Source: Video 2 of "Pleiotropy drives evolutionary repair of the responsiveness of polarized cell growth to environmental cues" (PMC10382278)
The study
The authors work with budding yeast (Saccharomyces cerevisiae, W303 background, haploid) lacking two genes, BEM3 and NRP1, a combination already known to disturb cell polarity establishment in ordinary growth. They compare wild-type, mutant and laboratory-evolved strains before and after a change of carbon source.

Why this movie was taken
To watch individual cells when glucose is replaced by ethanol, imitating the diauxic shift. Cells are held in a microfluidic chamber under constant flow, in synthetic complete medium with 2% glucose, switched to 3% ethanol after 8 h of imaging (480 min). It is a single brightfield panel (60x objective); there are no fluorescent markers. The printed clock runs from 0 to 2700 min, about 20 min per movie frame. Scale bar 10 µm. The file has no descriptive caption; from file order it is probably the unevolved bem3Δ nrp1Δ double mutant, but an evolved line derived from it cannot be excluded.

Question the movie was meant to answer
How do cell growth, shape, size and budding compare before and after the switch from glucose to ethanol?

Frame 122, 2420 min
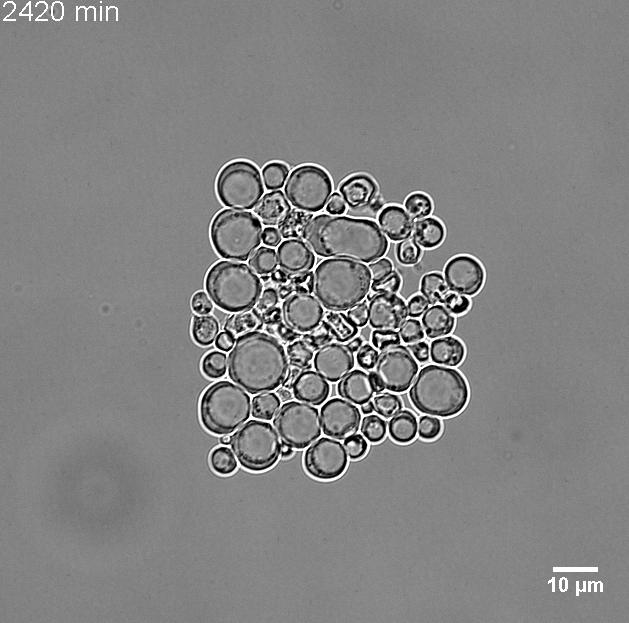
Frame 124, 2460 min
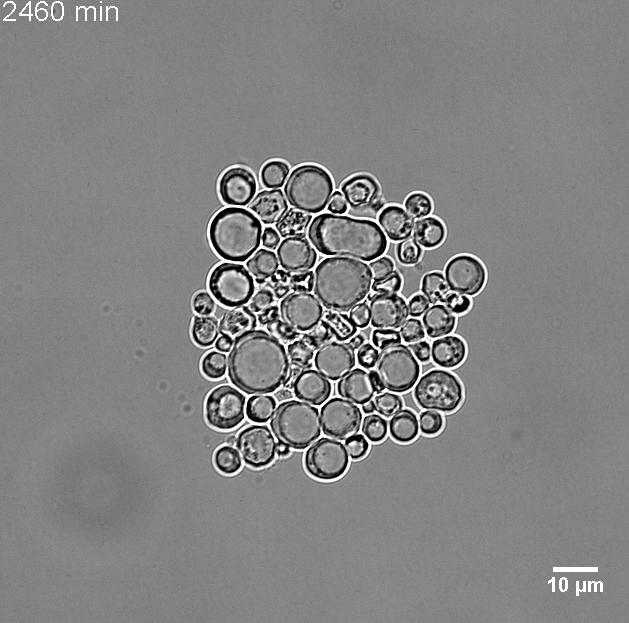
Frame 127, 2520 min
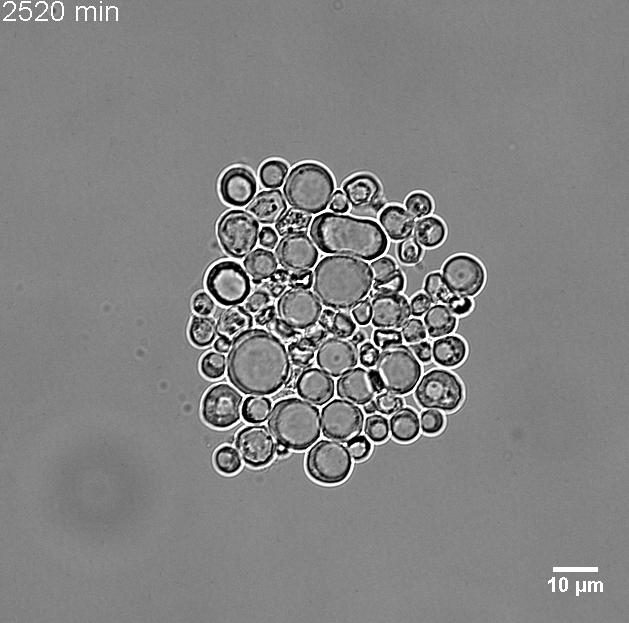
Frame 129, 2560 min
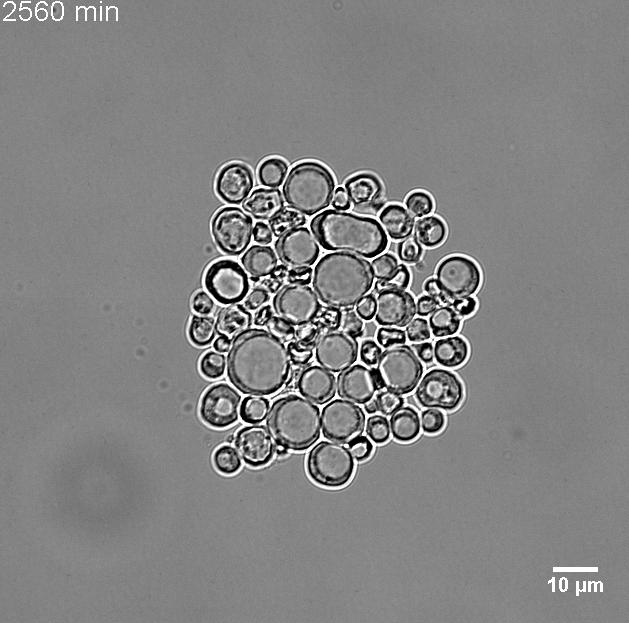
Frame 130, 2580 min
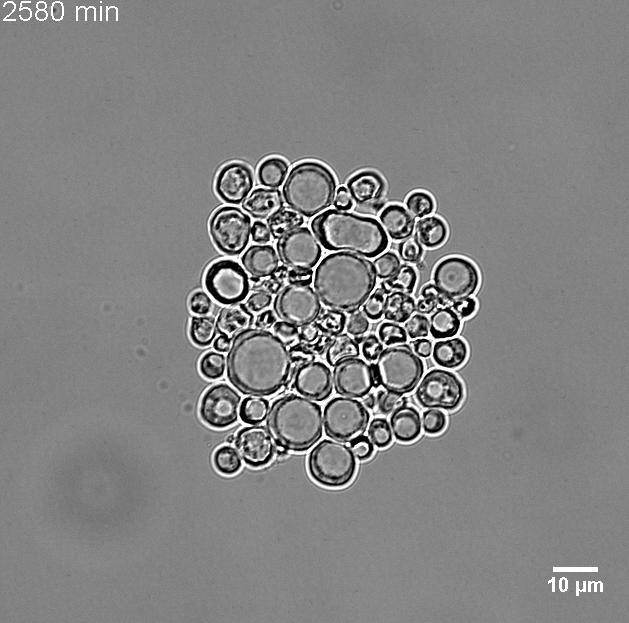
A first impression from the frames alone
Burst of collapses begins at the colony edge and moves inward over about four hours. Frames show five large edge cells losing volume by 2440-2460 min and another edge giant by 2520. Two mid-sized interior cells follow by 2580, the lower-left interior giant by 2680, and the fused pair turns granular by 2700, when the big central cell is strongly rimmed. One upper edge giant, however, fails only at 2700. Earlier failures were scattered in time and place. Inference: order from edge to interior would fit a change arriving with the medium (osmolarity, ethanol, oxygen, flow or pressure) more than independent ageing. The alternative is that the edge simply held more oversized cells.

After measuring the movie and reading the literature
Giant yeast collapse when growth suddenly resumes
About 40 hours into the recording of one mutant yeast colony, six of nine larger cells at the rim (against one of thirteen inside) began to fail within 40 minutes, at about the time when most tracked survivors and the strain in the paper's other movie began growing several times faster, which suggests but does not prove that a richer medium had reached the chamber.

No run log, flow tracer or second chamber of this strain was available, so the cause of the event below is inferred, and it rests on one colony.

These yeast lack two polarity genes and, after glucose is replaced by ethanol, swell instead of budding. The first reader noticed giant cells at the rim failing almost together late in the movie and suspected something arriving with the medium.

The burst is real. Illumination is flat. By 2460 min, 6 of 9 larger rim cells had shrunk with a dark rim or turned granular, against 1 of 13 interior cells (p=0.007). Cell-sized abrupt changes rose from 0.3-0.7 to 4 per frame. Restricting to the largest cells weakens the edge bias to 6/8 against 1/5, p=0.10, and the scoring was unblinded.

The inward wave came out negative. The inner fused pair reacts in the first frame, two rim cells never fail, another fails last, and 7 of 13 interior cells never fail.

The main clue is what living cells do. All 12 fitted cells grew faster at 2420-2560 min than before, 10 of them by about two standard errors or more, and 8 of 12 later reached 0.16-0.32 per hour against at most 0.07 before. Whole-colony expansion in this movie rose only slightly. In the paper's other movie, expansion was 0.11 per hour in glucose, 0.01-0.02 in ethanol, then 0.13 from 2500 min, and the same measure detects the documented switch. New small cells crowd its edge.

I infer that the medium improved at about 40 h, most likely because glucose returned. Against this, Methods describe one switch at 8 h, the main movie lags by 20-40 min, and the other movie shows no collapse burst. Printed panels stop at 39.90 h. If the inference holds, the last five hours of both videos should not be read as ethanol growth.

So a medium-borne trigger is supported but unproven; a slow front is not supported. Why rim cells go first is open: less support from neighbours, physiology or somewhat larger size.

The paper reports lysis in ethanol but not this event. Failure of some cells on sudden glucose is known, though published imbalance is reversible for hours and sugar-induced death needs missing nutrients; both fit imperfectly. Turgor-driven failure is equally untested. What remains new is one timed burst. It needs the run log, other chambers, and a deliberate early ethanol-to-glucose switch.

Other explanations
1. Independent size-driven lysis in ethanol, as the paper states. For: earlier scattered failures, a dark-rim signal already rising slowly, the paper's text, no burst in Video 1. Against: 5- to 15-fold jump in cell-sized events at frames 123-124; the largest cell, 67, was interior and late; growth accelerates at about the same time. As sole cause 0.15. 
2. The edge simply held more oversized cells. For: mean radius 23.2 px at the edge against 20.1 px inside; the size-restricted comparison is not significant (p=0.10). Against: in that subset interior cells are not smaller (26.2 against 23.9 px). Could account for part of the edge bias 0.35; does not explain timing. 
3. Slow inward front. Against: J rimmed in the first frame; in the first window the nine interior cells rise to 0.02-0.20/h and the three edge cells to 0.06-0.09/h. 0.1. 
4. Flow or pressure fault, drying or hyperosmotic change. For: rimmed, shrunken cells look dehydrated. Against: neighbours do not shrink; survivors and Video 1 speed up. 0.08 alone. 
5. Focus or illumination artefact. Against: flat background, cell-specific changes. 0.01. 
6. Mechanism under the preferred explanation: failed glycolytic start-up or wall/turgor failure. Neither was tested; brightfield cannot separate them.

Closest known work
Nearest opened, for the death itself: PMC10382278 (source): enlargement and lysis of this mutant in ethanol. New here: the timed burst after 40 h and its coincidence with renewed fast growth. 
Nearest opened, for the proposed cause: PMC5349229: a sudden move to high glucose leaves 7% of wild-type cells failing to start glycolysis while the rest grow; no giant cells, edge bias or visible collapse in the passages read. 
PMC7815144 (opened): theory of substrate-accelerated death; says imbalanced cells recover if glucose is removed within several hours, slower than the collapse here, which counts against this mechanism. 
PMC13186538 (opened): sugar-induced death of growing cells is necrotic within about 15 min, but without other nutrients, which protect; the media described here are synthetic complete, which counts against it. 
PMC6763471 (opened): model of osmolyte uptake, including glucose, driving cell expansion; no giant-cell collapse in the passages read. 
PMC6386581 (abstract only): excessive size impairs yeast function.
Left as new: one colony's burst, not a new mechanism.

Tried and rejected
Colony-area mask on Video 1 failed (it filled the whole field); expansion was measured from displacement fields instead. First versions of the displacement and correlation scripts returned nothing and were replaced. The displacement measure shows only a small rise in the main movie (0.004/h at 2200-2380 to 0.017/h at 2500-2600, far below its glucose-phase 0.181/h), so the acceleration there rests on fitted single cells, not on the whole colony. Automatic circle detection gave many false small circles, so cells were chosen by hand. In Video 1 inter-frame change rises at all depths within one or two frames, against a slow front there, but motion confounds it. Radii of collapsed cells late in the movie are unreliable. Searches found no direct match, which is weak evidence of absence.

